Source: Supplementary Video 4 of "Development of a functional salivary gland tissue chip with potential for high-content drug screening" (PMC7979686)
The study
The authors partially dissociate mouse submandibular or human parotid salivary gland into small cell clusters and culture them in MMP-degradable PEG hydrogel inside spherical microbubble wells. The resulting tissue pieces are called salivary gland mimetics (SGm). They test the state of the SGm over 14 days and their use for drug testing.

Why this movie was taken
It is the example of calcium imaging on a single human SGm at day 7 of culture, stimulated with the muscarinic agonist carbachol (CCh). For this assay an SGm is taken out of its well, loaded with the calcium dye Fura-2 AM, perfused with buffer and then agonist (methods: 100 nM CCh), and imaged with a x40 oil objective. Colour should be the 340/380 nm ratio, which rises with intracellular calcium; no colour key is printed, but blue to red is presumably low to high. Single panel on black. The methods give one capture per second; movie timing, moment of CCh addition and scale bar are not shown.

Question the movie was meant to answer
Does intracellular calcium change in a human SGm given CCh, and if so, when and where in the tissue?

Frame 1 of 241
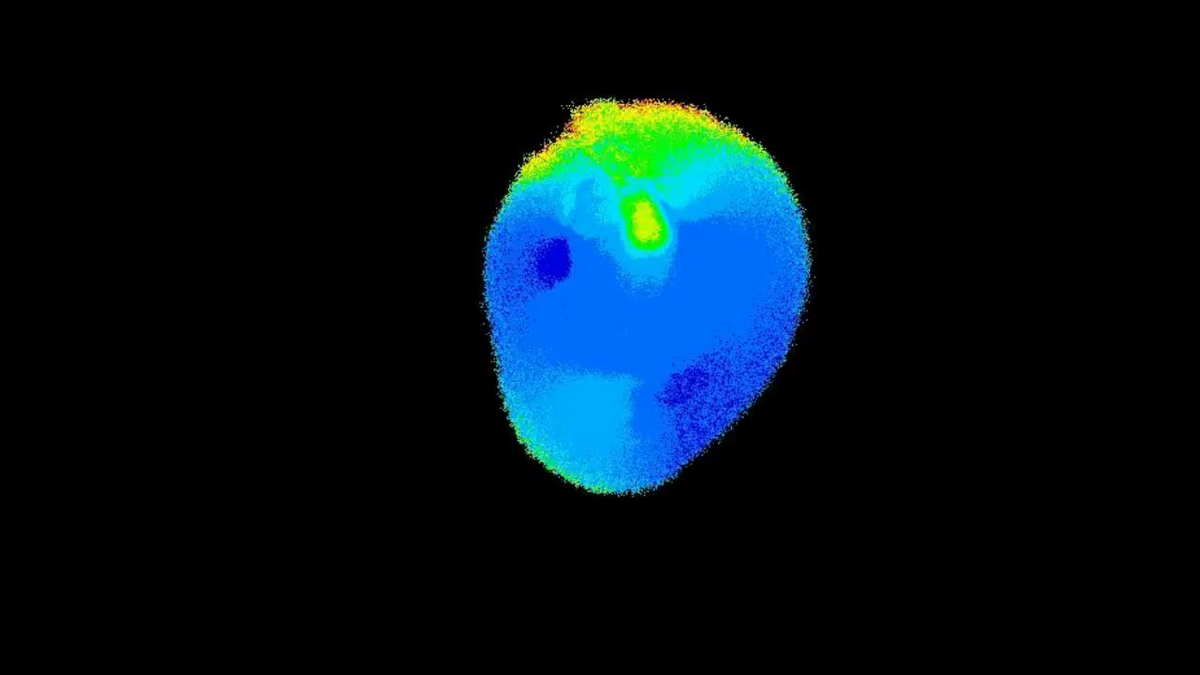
The human parotid mimetic is probably at or near rest, with most of its cells holding calcium low while they wait for a secretory signal. It is a compact cluster of gland cells kept for seven days in gel, expected to include acinar and duct-like cells, though Fura-2 cannot tell them apart. In native salivary acini, carbachol acts mainly on M3 (and M1) muscarinic receptors; Gq and phospholipase C then make IP3, which releases calcium from the ER, and store-operated entry through Orai1 sustains the rise. That calcium opens apical TMEM16A chloride channels and basolateral potassium channels, driving fluid secretion. The experiment asks whether this receptor-to-calcium pathway still works here, and in which cells.

The Fura-2 ratio is low and fairly even through the tissue body, consistent with pumps keeping cytosolic calcium down, but one pole and a compact spot just inside it already read higher. The spot, perhaps one cell or a few, could be spontaneously active, stressed or leaky; the broad pole could hold similar cells or an early response, since the moment of agonist addition is unmarked. The speckled high rim is less trustworthy, because thin, weakly dyed edges give noisy ratios. Individual cell borders are not resolved.

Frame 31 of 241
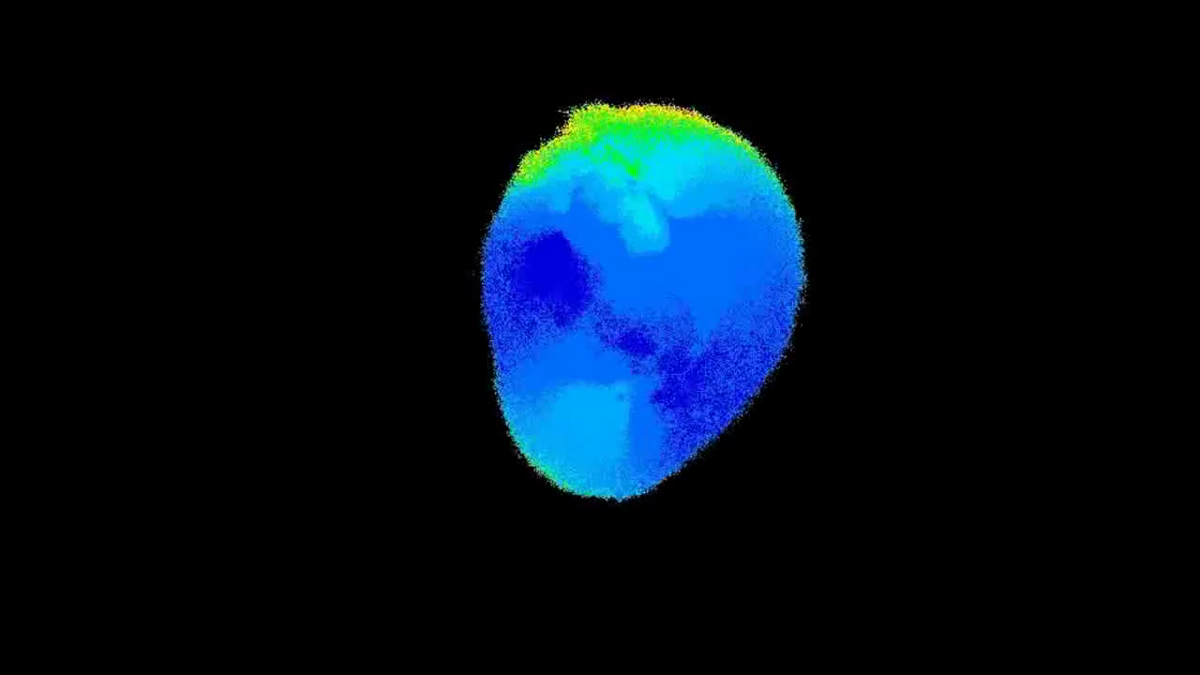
The mimetic's cells are lowering their calcium almost everywhere, the opposite of what an agonist response would do. The compact spot beneath the high pole falls steadily to only slightly above its surroundings, with most of the fall done by about frame 26. That favours a spontaneous or handling-induced calcium transient that was already ending when recording began. SERCA pumps refilling the ER and plasma-membrane pumps exporting calcium would produce this recovery, and it makes a permanently leaky or dying cell less likely.

The high pole also eases down, which weakens the idea of an early carbachol response there, while low-ratio areas on one flank and through the middle enlarge and begin to join. The cells there may be settling under perfusion, though slow Fura-2 baseline drift could shift the whole tissue in the same way. The interior of the moderately raised patch at the opposite pole keeps its reading while its margin retreats slightly. That display is built from a few coarse ratio steps, so a small fall inside the patch could go unseen and steady calcium there is not proved. No calcium rise spreads through the tissue, consistent with a pre-stimulus baseline.

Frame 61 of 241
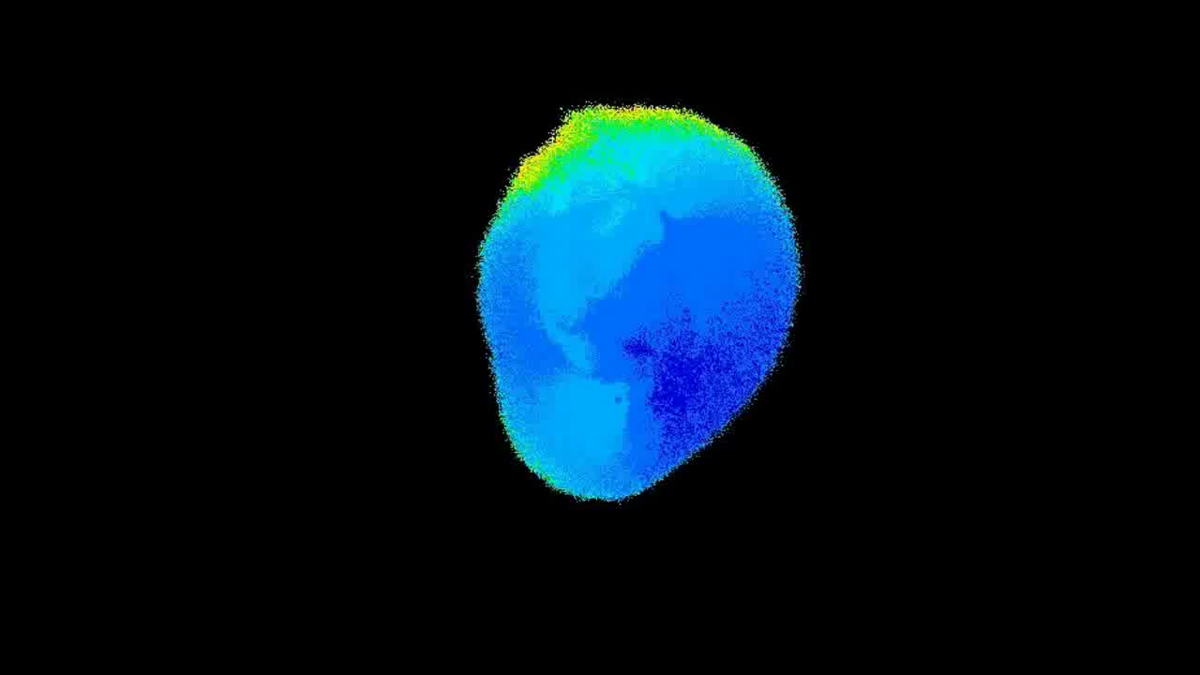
The cells of one flank abruptly raise their calcium, the first real rise in this mimetic and its sharpest change so far. The flank's low-ratio area starts to shrink at about frame 48, is nearly gone by frame 51, and then the flank and the adjoining shoulder of the high pole jump together by about frame 53, leaving the flank well above its earlier level. From there the raised zone extends along the flank and reaches the patch at the opposite pole by about frame 60. The opposite flank stays low, and its side of the high pole keeps easing down, so uniform dye drift cannot explain this; the tissue hardly shifts during the jump.

A fast onset followed by extension is what IP3-driven release of ER calcium would give, and this is a strong candidate for the start of the carbachol response. In the whole-chip recording of human mimetics from the same study, the average signal also turns upward at about frame 47–51, although a shared addition time is not documented. The flank cells could be reached first by agonist or carry more muscarinic receptors, and the extension could reflect agonist arrival or signalling between cells through gap junctions or released ATP. A spontaneous regional rise remains possible because the addition is unmarked.

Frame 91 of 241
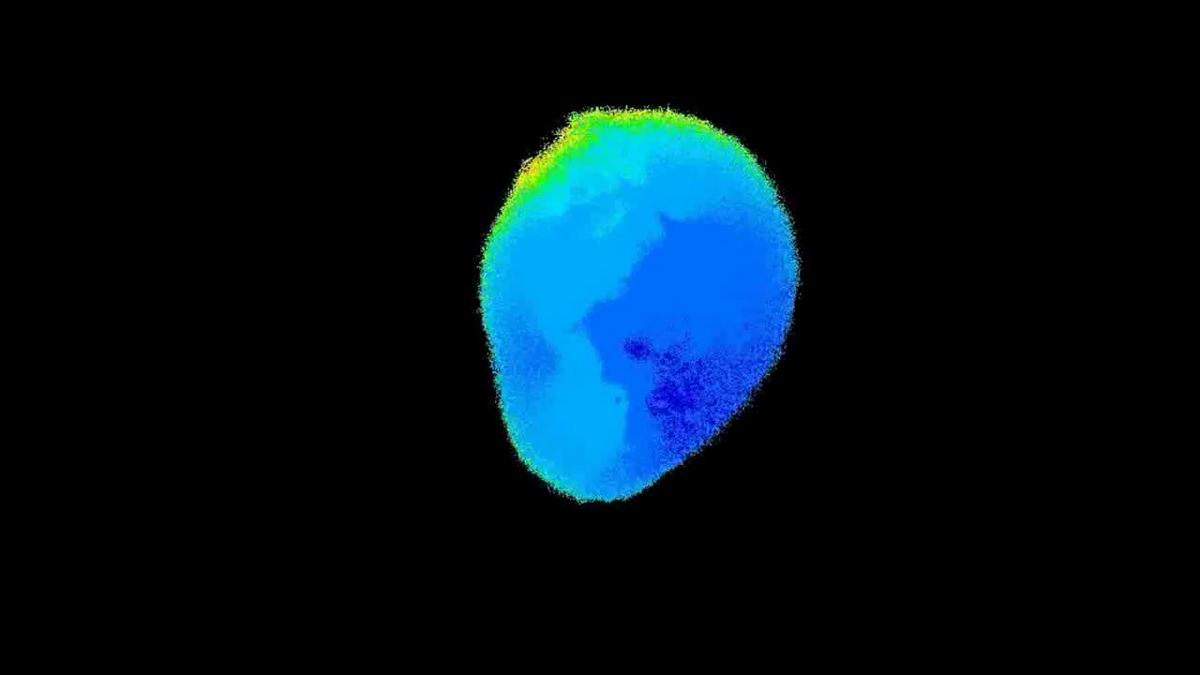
The flank cells raise their calcium a little further, then level off, as expected when release and entry come into balance with pumping. A second small step comes at about frames 70–73, strongest in the adjoining shoulder of the high pole; the remaining low-ratio strip along the outer flank shrinks to a faint patch, and the raised zone joins the patch at the opposite pole. A short bright streak on the flank side of the old compact spot stays raised, while the spot itself does not climb, so different cells are active there. The outer shoulder then eases by frame 91, while the flank interior holds.

A sustained regional rise fits a muscarinic response, with IP3-driven ER release followed by Orai1 entry, better than a brief spontaneous transient, though the unmarked addition time still leaves this open. Part of the low middle and then the opposite flank also rise weakly, later than the first flank. That order suggests that agonist, or a signal between cells, reaches them late or that they respond less. The upper low centre shows no rise, although its calcium could change slightly within one coarse step of the display.

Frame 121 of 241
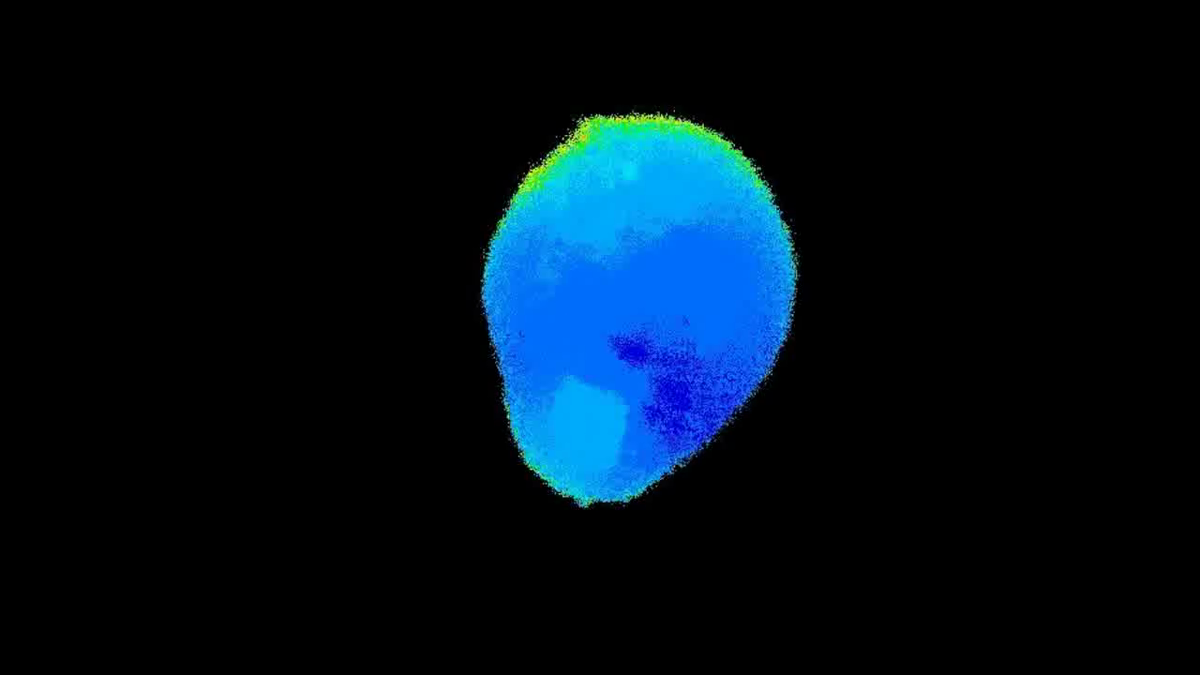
The flank cells are now lowering their calcium again, so the rise was a transient of roughly 60–70 frames whose release and entry have fallen below the rate of pumping. The raised zone holds until about frame 101, then its bridge to the patch at the opposite pole narrows and breaks by about frame 118. The steepest retreat comes after frame 114, as low ratio spreads across the flank toward the high pole. The streak beside the old compact spot fades by about frame 111, and the pole's shoulder also eases.

Reversal does not argue against carbachol. The single mouse mimetic filmed with carbachol in the same study rises at about frame 20 and is back at its starting level by about frame 115, so a response that ends during recording is expected of this preparation. Agonist washout, receptor desensitisation or waning calcium entry could end it; the movie cannot separate these, and a spontaneous regional rise is still not excluded. The interior of the opposite-pole patch keeps its reading, but its margin draws in, so those cells are not fully independent of the flank. The opposite flank loses its weak gain at the end. The tissue also shifts slightly by frame 121, which could exaggerate the last step.

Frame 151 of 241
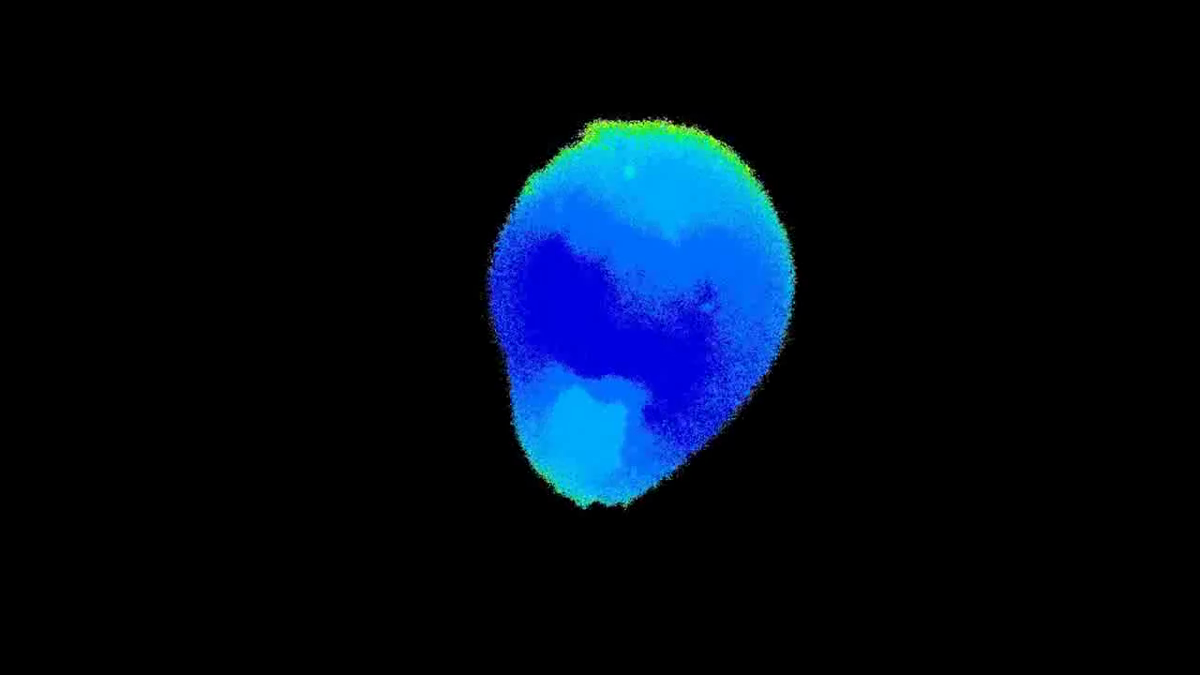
The flank cells complete their recovery, with calcium clearance by SERCA and plasma-membrane pumps probably outpacing release and entry until a balance returns. The flank is still intermediate at frame 126. A low-ratio focus then appears within it by about frame 128, joins the low middle by about frame 132, and the low belt widens until about frame 146 before nearly levelling off. The focus appears within the area that was lowest before the rise, so these cells seem to return to their own resting state. The flank again reads at the display's lowest step, so any deeper fall there would be hidden. The centre is different: it drops below any level it had earlier in the movie.

The interior of the opposite-pole patch keeps its reading while its margin draws in further, and the rim on the high pole's far side rises slightly, so uniform dye drift does not explain the fall. A small speck near the rim of the high pole stands out more, because the tissue around it has fallen; it is not the earlier compact spot, whose site has sunk to the level of its surroundings. The outline also draws in along the flank as ratios there fall, so movement or focus may contribute.

This is recovery rather than a response: no new rise spreads through the tissue.

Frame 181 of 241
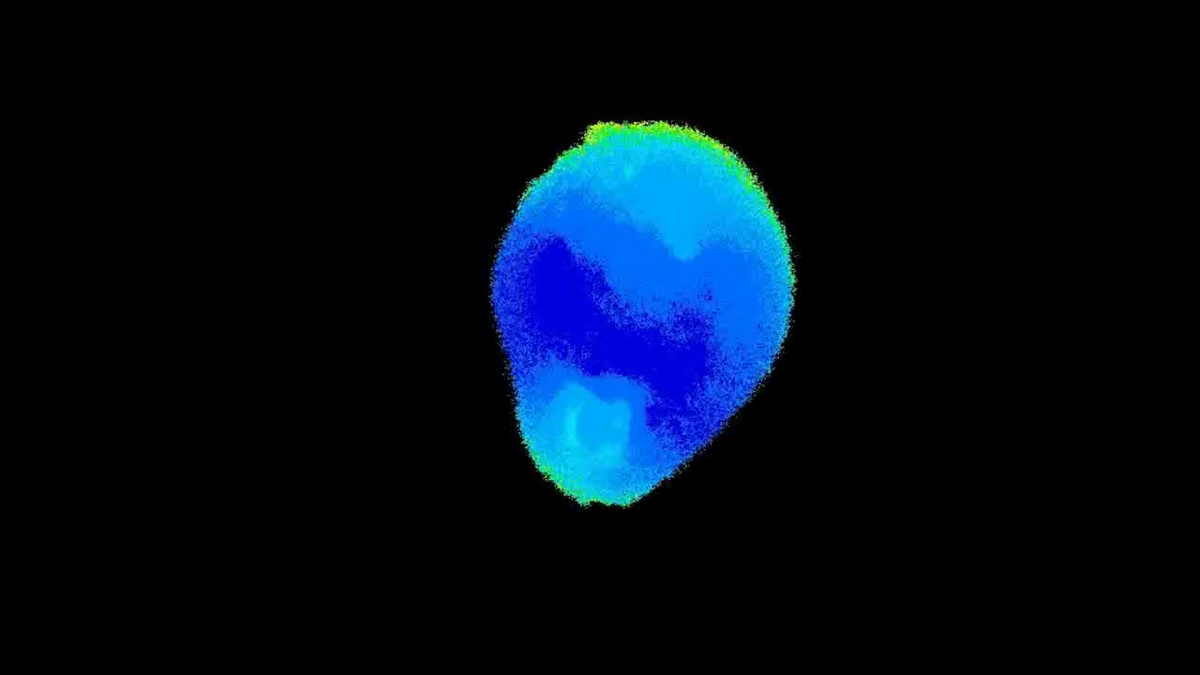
The mimetic's cells stop losing calcium at about frame 153 and then raise it slowly at several separate sites, as if release or entry slightly exceeds pumping again. The clearest riser is in the patch at the opposite pole, whose interior had shown no change: a small crescent appears there by about frame 166 and strengthens to frame 181, with its surroundings also rising. This is probably one or a few cells whose ER is releasing calcium.

The high pole's raised zone also pushes a tongue toward the centre, mostly after frame 161. The centre recovers gradually from its upper side, so the low belt across the tissue thins, while its core stays at the lowest step. The speck near the high pole's rim does not change.

This rise is slow and patchy, unlike the abrupt jump of the flank earlier. It could be renewed release in cells still exposed to agonist, late recruitment of deeper or less sensitive cells, spontaneous activity or dye drift. The mouse mimetic filmed with carbachol also shows small local rises after its main response has ended, so such late activity need not mark the addition of agonist. The crescent argues against drift alone, although the tissue shifts slightly, so a focus change could help reveal it.

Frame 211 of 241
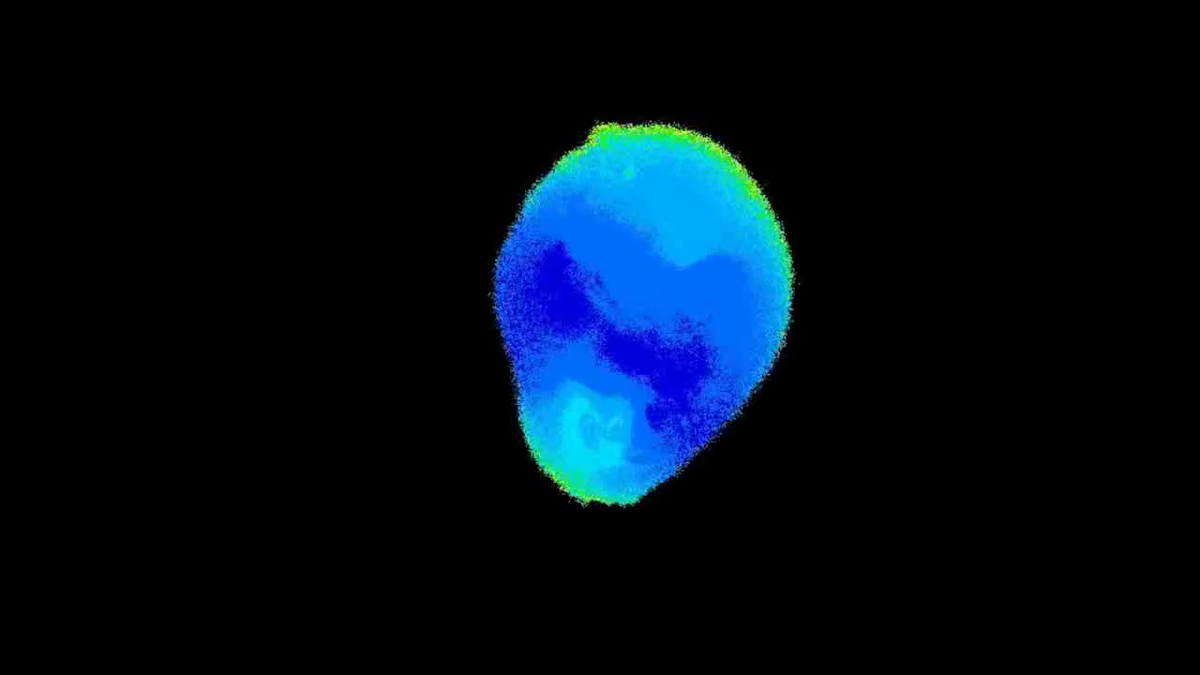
The mimetic's cells keep raising calcium, and the rise becomes wider. The patch at the opposite pole still leads: its crescent widens from about frame 191 and by frame 201 forms a broad partial ring of higher ratio around a lower, structured core. These cells are probably recruiting neighbours or releasing more ER calcium; an acinus-like group around a lumen could give this shape, but cell borders are not resolved.

The low belt shrinks steadily from both sides and nearly splits at its middle by about frame 206. The opposite flank's outer margin and the high pole's far rim also climb, whereas the flank that rose first hardly changes. The leading sites have therefore swapped since the first rise. Cells of the first flank might be desensitised or still refilling their stores, but this is a guess.

The rise remains small and gradual, without the sharp onset of the flank episode. Separate leading sites fit uneven calcium release better than uniform dye drift, yet neither their timing nor their shape identifies carbachol as the cause.

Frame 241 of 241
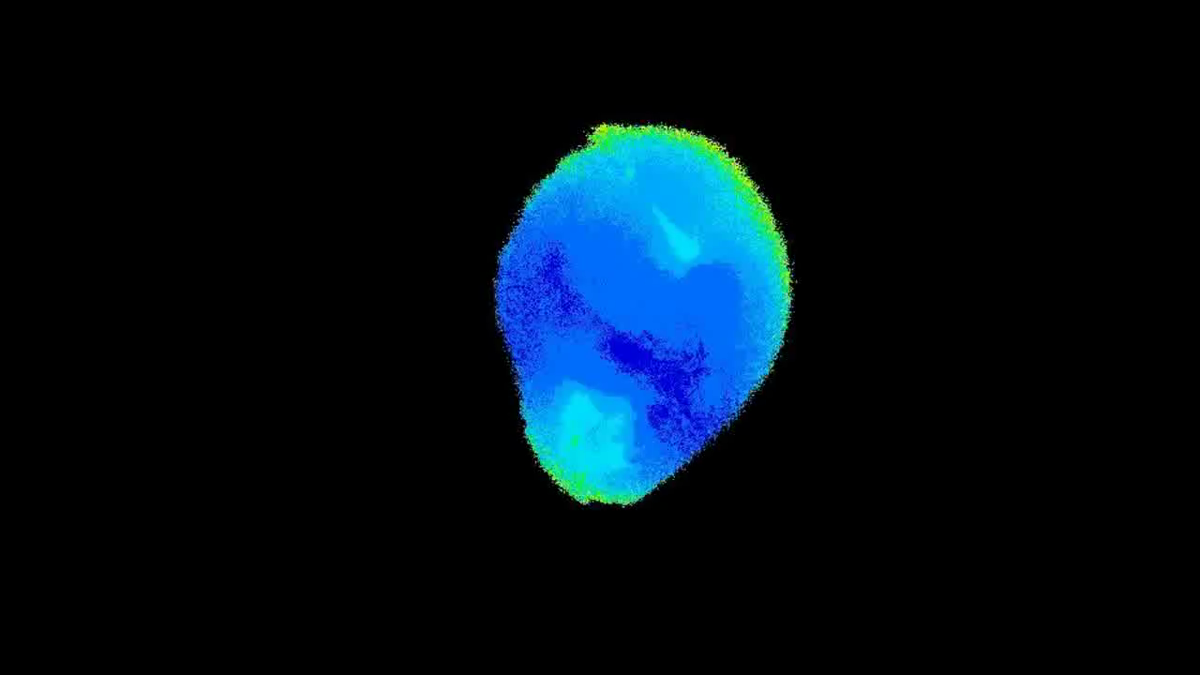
The mimetic's cells raise calcium further, and a second group has now joined. A narrow wedge at the inner edge of the high pole's raised zone is faint by frame 216 and strengthens to frame 241; its fixed place and sharp outline suggest a few elongated or aligned cells releasing ER calcium.

In the opposite-pole patch, the lower core fills in and a small, higher focus emerges by about frame 226, then grows. The filling core weakens my lumen suggestion: it more likely held cells that responded later or less.

The flank that rose first finally joins after about frame 226, and the low belt breaks up mainly there, while its middle persists. The rim of the high pole's far side and the opposite flank's margin climb as well. Separate foci on a broad rise fit uneven IP3-driven release, perhaps under continuing agonist, better than dye drift alone. This rise is slower than the flank's earlier jump, and spontaneous activity or slight tissue movement could contribute, so it is a weaker candidate for the first effect of carbachol. The movie ends while ratios are rising, so it shows neither peak nor recovery of this rise.

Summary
In native salivary acini, carbachol acts on muscarinic receptors. IP3 then releases ER calcium, Orai1 entry sustains the rise, and chloride and potassium channels drive fluid secretion (PMC12939591), while SERCA and plasma-membrane pumps restore rest. The Fura-2 ratio reports only the calcium step here, and the display shows it in a few coarse steps.

The mimetic began with one raised pole and a compact active spot beneath it. The spot had largely recovered by about frame 26 while calcium fell almost everywhere. One flank and the adjoining shoulder began to rise at about frame 48, jumped by frame 53, and extended to the opposite-pole patch by about frame 60. The low middle and opposite flank followed weakly. The rise levelled off near frame 73, fell from about frame 101, steeply after 114, and the tissue was at its lowest near frame 153. A slower second rise followed: a crescent in the opposite-pole patch by about frame 166, steady shrinking of the low belt, and a wedge near the first pole from about frame 216. Calcium was still rising at frame 241. At one frame per capture, which is unconfirmed, the movie lasts about four minutes.

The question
The movie answers this partly. Calcium does change in this human mimetic, but unevenly. The first rise (about frames 48–120) is strongest in one flank and the neighbouring shoulder, with weak, later gains in part of the middle and the opposite flank. It is the better candidate for the carbachol response: its onset takes only a few frames, it spreads, and it reverses. The single mouse mimetic from the same study rises at about frame 20 and recovers by about frame 115, and the human whole-chip recording turns upward at about frame 47–51, although that recording then stays raised. The second rise is gradual and could be renewed or late release, spontaneous activity or partly drift; the mouse mimetic also shows small local rises after its main response. Because addition is unmarked and there is no unstimulated or atropine control, the movie cannot prove that carbachol caused either rise, or give a latency.

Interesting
1. The leading cells swap. The flank leads the first rise but is among the last to join the second, which the opposite-pole patch and later the wedge lead (high confidence in the order, low in the cause). Flank receptors may be desensitised or stores still refilling, or cell types may differ. Repeated carbachol pulses, then staining the same mimetic for AQP5, keratins and M3, would test this.

2. The first rise extends from the flank to the patch over roughly 8 frames and appears in the middle and opposite flank only later, after about frame 66. This could be a signal passing between cells or slow agonist entry (low confidence); coarse display steps blur the arrival times. Gap-junction blockers, apyrase and a dye marking agonist arrival, with single-cell resolution and raw ratios, could separate these.

3. The tissue outline becomes smaller, by about 10% in width, 4% in length and 15% in area between frames 1 and 241, with most of the loss after frame 81. Cells may lose potassium chloride and water during secretion, or myoepithelial cells may contract. However, the mouse mimetic's visible area also shrinks by about 6%, including after its response has ended, and human salivary organoids in other work swell over an hour with carbachol (PMC9174290). Dye loss at the masked edge or focus drift is therefore at least as likely (low confidence in a biological cause). Volume imaging with a calcium-insensitive dye, with and without a TMEM16A or myosin inhibitor, would test it.

